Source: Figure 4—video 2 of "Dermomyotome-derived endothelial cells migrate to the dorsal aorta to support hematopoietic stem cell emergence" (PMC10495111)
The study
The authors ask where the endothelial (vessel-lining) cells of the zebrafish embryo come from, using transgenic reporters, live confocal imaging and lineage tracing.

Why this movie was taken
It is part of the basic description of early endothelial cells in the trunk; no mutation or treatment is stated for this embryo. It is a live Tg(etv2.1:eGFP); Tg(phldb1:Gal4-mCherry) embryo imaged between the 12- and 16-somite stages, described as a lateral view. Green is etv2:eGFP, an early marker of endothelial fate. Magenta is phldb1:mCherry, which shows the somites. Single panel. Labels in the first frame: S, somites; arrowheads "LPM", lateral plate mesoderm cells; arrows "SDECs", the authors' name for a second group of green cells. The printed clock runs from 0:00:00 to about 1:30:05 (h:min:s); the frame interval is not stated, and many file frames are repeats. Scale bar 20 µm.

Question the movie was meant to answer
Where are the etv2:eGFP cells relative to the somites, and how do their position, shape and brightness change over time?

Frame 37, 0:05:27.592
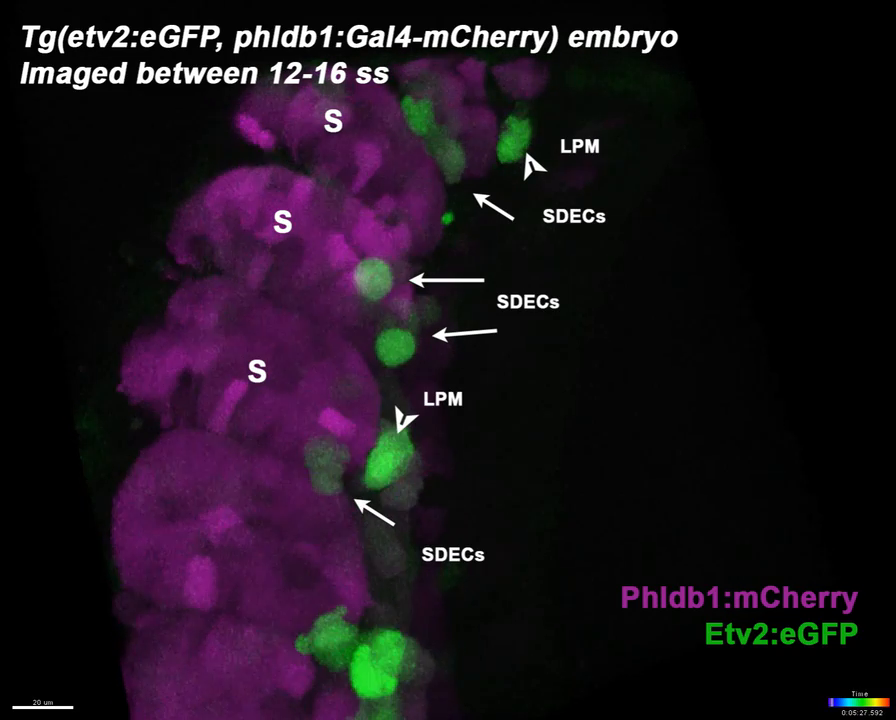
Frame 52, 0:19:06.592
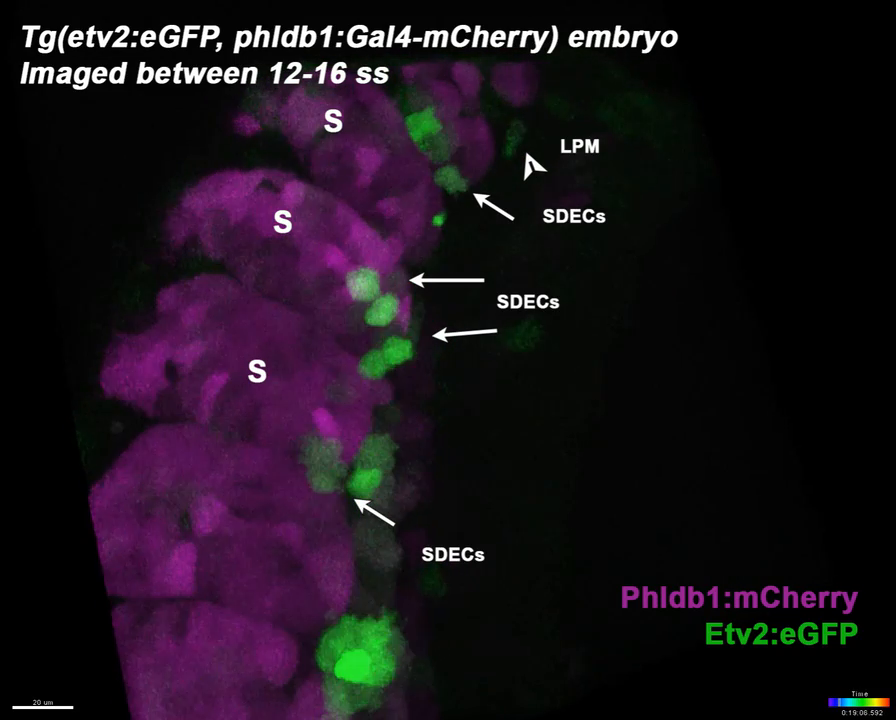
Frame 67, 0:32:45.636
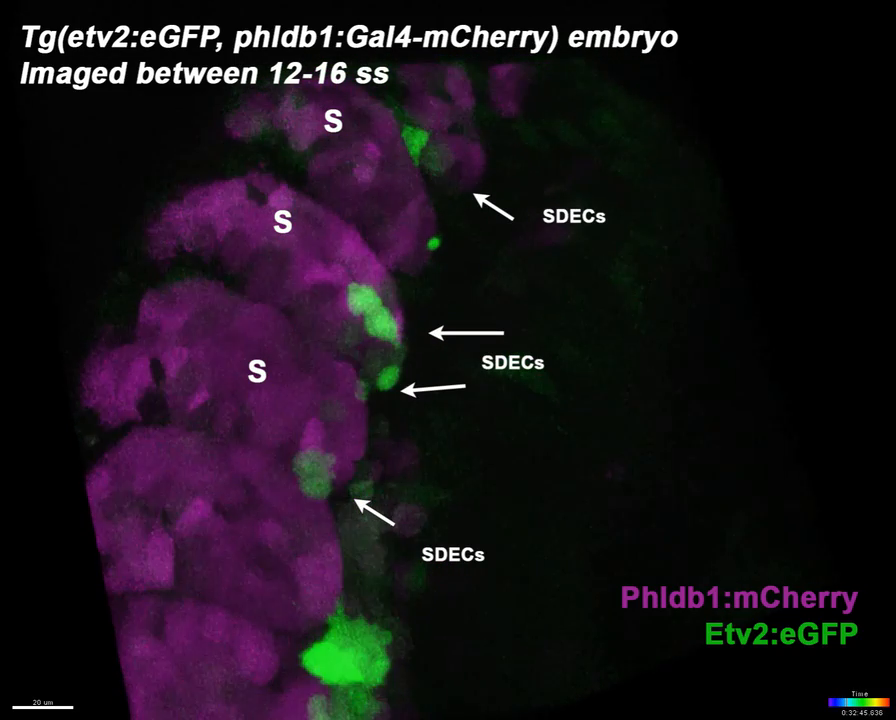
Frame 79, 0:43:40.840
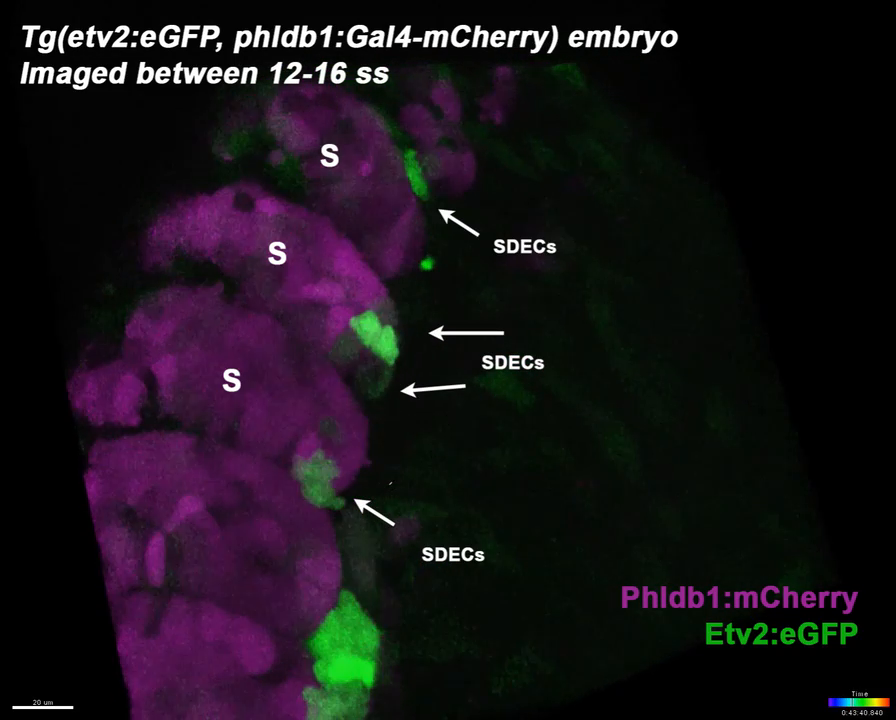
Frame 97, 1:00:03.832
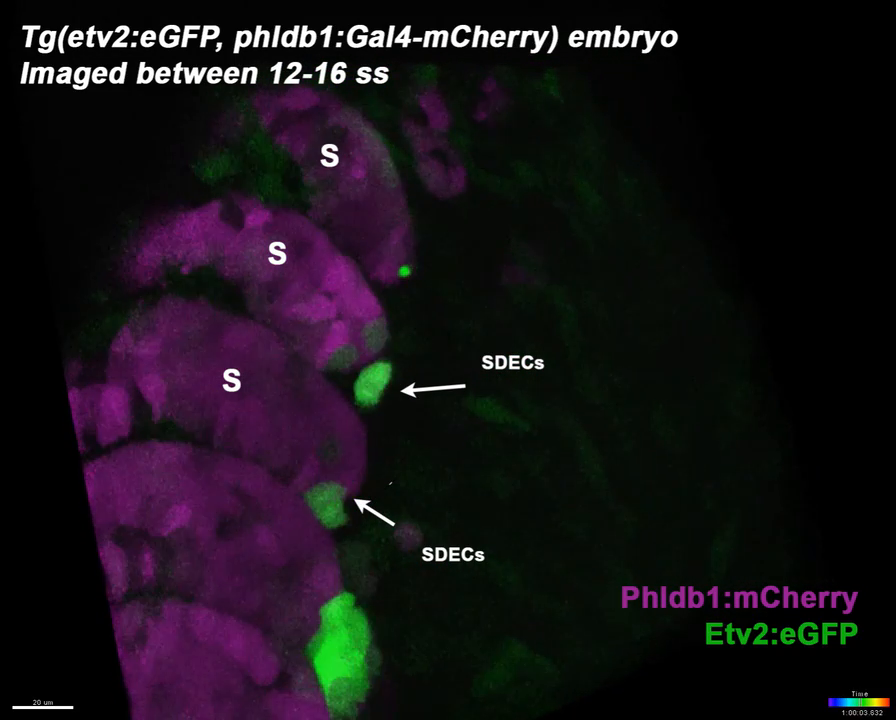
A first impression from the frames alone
The mCherry tint of the mixed-signal lineage is lost faster than mCherry protein should turn over. The upper daughter keeps a pale, mCherry-tinted half up to about 27 min. By about 33-35 min the pair is almost uniformly eGFP-dominated and brighter, just as it lengthens into a file. mCherry is usually a long-lived protein, so a loss this quick is better explained by the cell sliding out from under or over an mCherry-high neighbour than by an internal fate switch. Part of the double signal offered as evidence of somitic origin was then probably overlap in depth. Only the weak mCherry left at about 1:00, clear of the somite, bears on lineage. Rising eGFP that masks a constant mCherry level is the main alternative.

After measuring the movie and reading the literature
Lost red tint was probably a neighbouring cell's
One future vessel cell that seems to lose its muscle-block (red) colour within minutes had mostly been lying in line with a separate red patch, probably a neighbouring cell, which keeps most of its brightness and is left behind when the green cell slides away.

What cannot be tested comes first: the movie holds no z-planes, so depth is inferred. The claim covers one lineage in one embryo. A red patch left behind was seen in 1 of 4 tinted SDECs that I could follow.

The mixed-colour cell at the second somite divides, and its upper daughter seems to lose its mCherry tint. The change is real: between 25 and 38 minutes red in the upper half of the pair falls from 99 to 77 and green rises from 157 to 176. Falling red makes up about two thirds of the ratio change. Drift and bleaching are too small to matter.

Most of the red is not destroyed. A compact red patch has 44-45% of its area under green at 3-5 minutes, 92-95% at 19-22 and none from 35.5 minutes. Its red goes from 131 to about 110 at handover and back to 121-125, while green there falls from 170 to 26. I then asked whether the tracker had hopped to another red cell. Red at the two later arrival sites was ordinary beforehand and rose as the patch came, and nine threshold pairs gave the same course. The patch also sits at the mother's edge before division, although early tracking is less certain.

Evidence against must be stated. The patch dims and shrinks during handover, and the lower half of the pair, without the patch, also loses red. Some real decline, or falling surroundings, may therefore add to the effect.

Other cells set the limits. An mCherry-poor daughter turns paler on reaching somite 3, so overlap can tint a cell. The SDEC at somites 3/4 loses red while leaving, but no patch stays behind. In video 1, both SDECs shift mainly because green rises.

Clear of the somite, the second-somite cell holds a red-to-green ratio of 0.30-0.31, against 0.05-0.15 in green controls. That red is probably its own.

The paper uses these movies as supporting observations and, in the passages read, does not analyse the tint. Its origin claim has other support, including z-plane and photoconversion data. Projection-inflated colocalisation is already known.

The fast tint loss is best read as a depth-overlap artefact (about 0.85). The useful caution is narrow: in this movie, double colour over the somite is weak lineage evidence; colour after exit is better.

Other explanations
Rising eGFP masking constant mCherry: about 0.10 as main cause here. For: it gives about 31% of this change and most of the change in 2 of 2 video 1 SDECs. Against as sole cause: red falls 99 to 77 in the upper half, and the patch emerges.
Rapid true mCherry loss explaining the 27-35 min step: about 0.03. For: red also falls in the lower half. Against: most red reappears outside the outline. A slower decline is not excluded: R 68 (44 min) to 50 (60 min) with G 179 to 161-166, but ring red falls 48 to 12 too. The somite 3/4 SDEC likewise falls from R 44 to 25 with no patch left behind.
Unequal division: about 0.02. Against: the off-centre patch precedes division; early tracks are the least certain.
Bleaching, drift or display change: below 0.02.
Residual red as pure bleed-through: about 0.05; R/G 0.30 against 0.05-0.15 in controls.

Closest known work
Nearest opened: PMC6114514 (passages): colocalisation on maximum projections gives higher estimates and false positives. Same principle; different sample, no moving cells. What is left here is only the worked example: one patch followed into and out of a green outline.
PMC5499208 (opened, abstract passage only): maximum projection can create artefacts.
PMC8863375 (passages): cells move within zebrafish somites at these stages, and etv2 angioblasts are imaged; no phldb1/etv2 overlap in the passages read.
PMC10495111 (source, passages): same movie, tint not analysed.
PMC6660218 (not opened, abstract): fluorescent proteins have long half-lives. The half-life of this Gal4-mCherry was not found.

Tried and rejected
Failed scripts: a check (syntax), and the video 1 part of a check (array shape), redone in a check. One LPM control box caught the printed label (R 198) and was discarded. Somite-1 green cells: R/G 0.42 to 0.13, but the mask mixes cells and label, so not counted. Somite 3/4 SDEC as a second uncovering: rejected, no red patch is left behind; my earlier 'ends near background' is narrowed to R/G 0.24, modestly above controls. Video 1 as a repeat: rejected for both SDECs. Drift and bleaching: rejected. A second red patch at the outer edge disappears between 33 and 35.5 min, unexplained; it shows red objects can also leave the view.

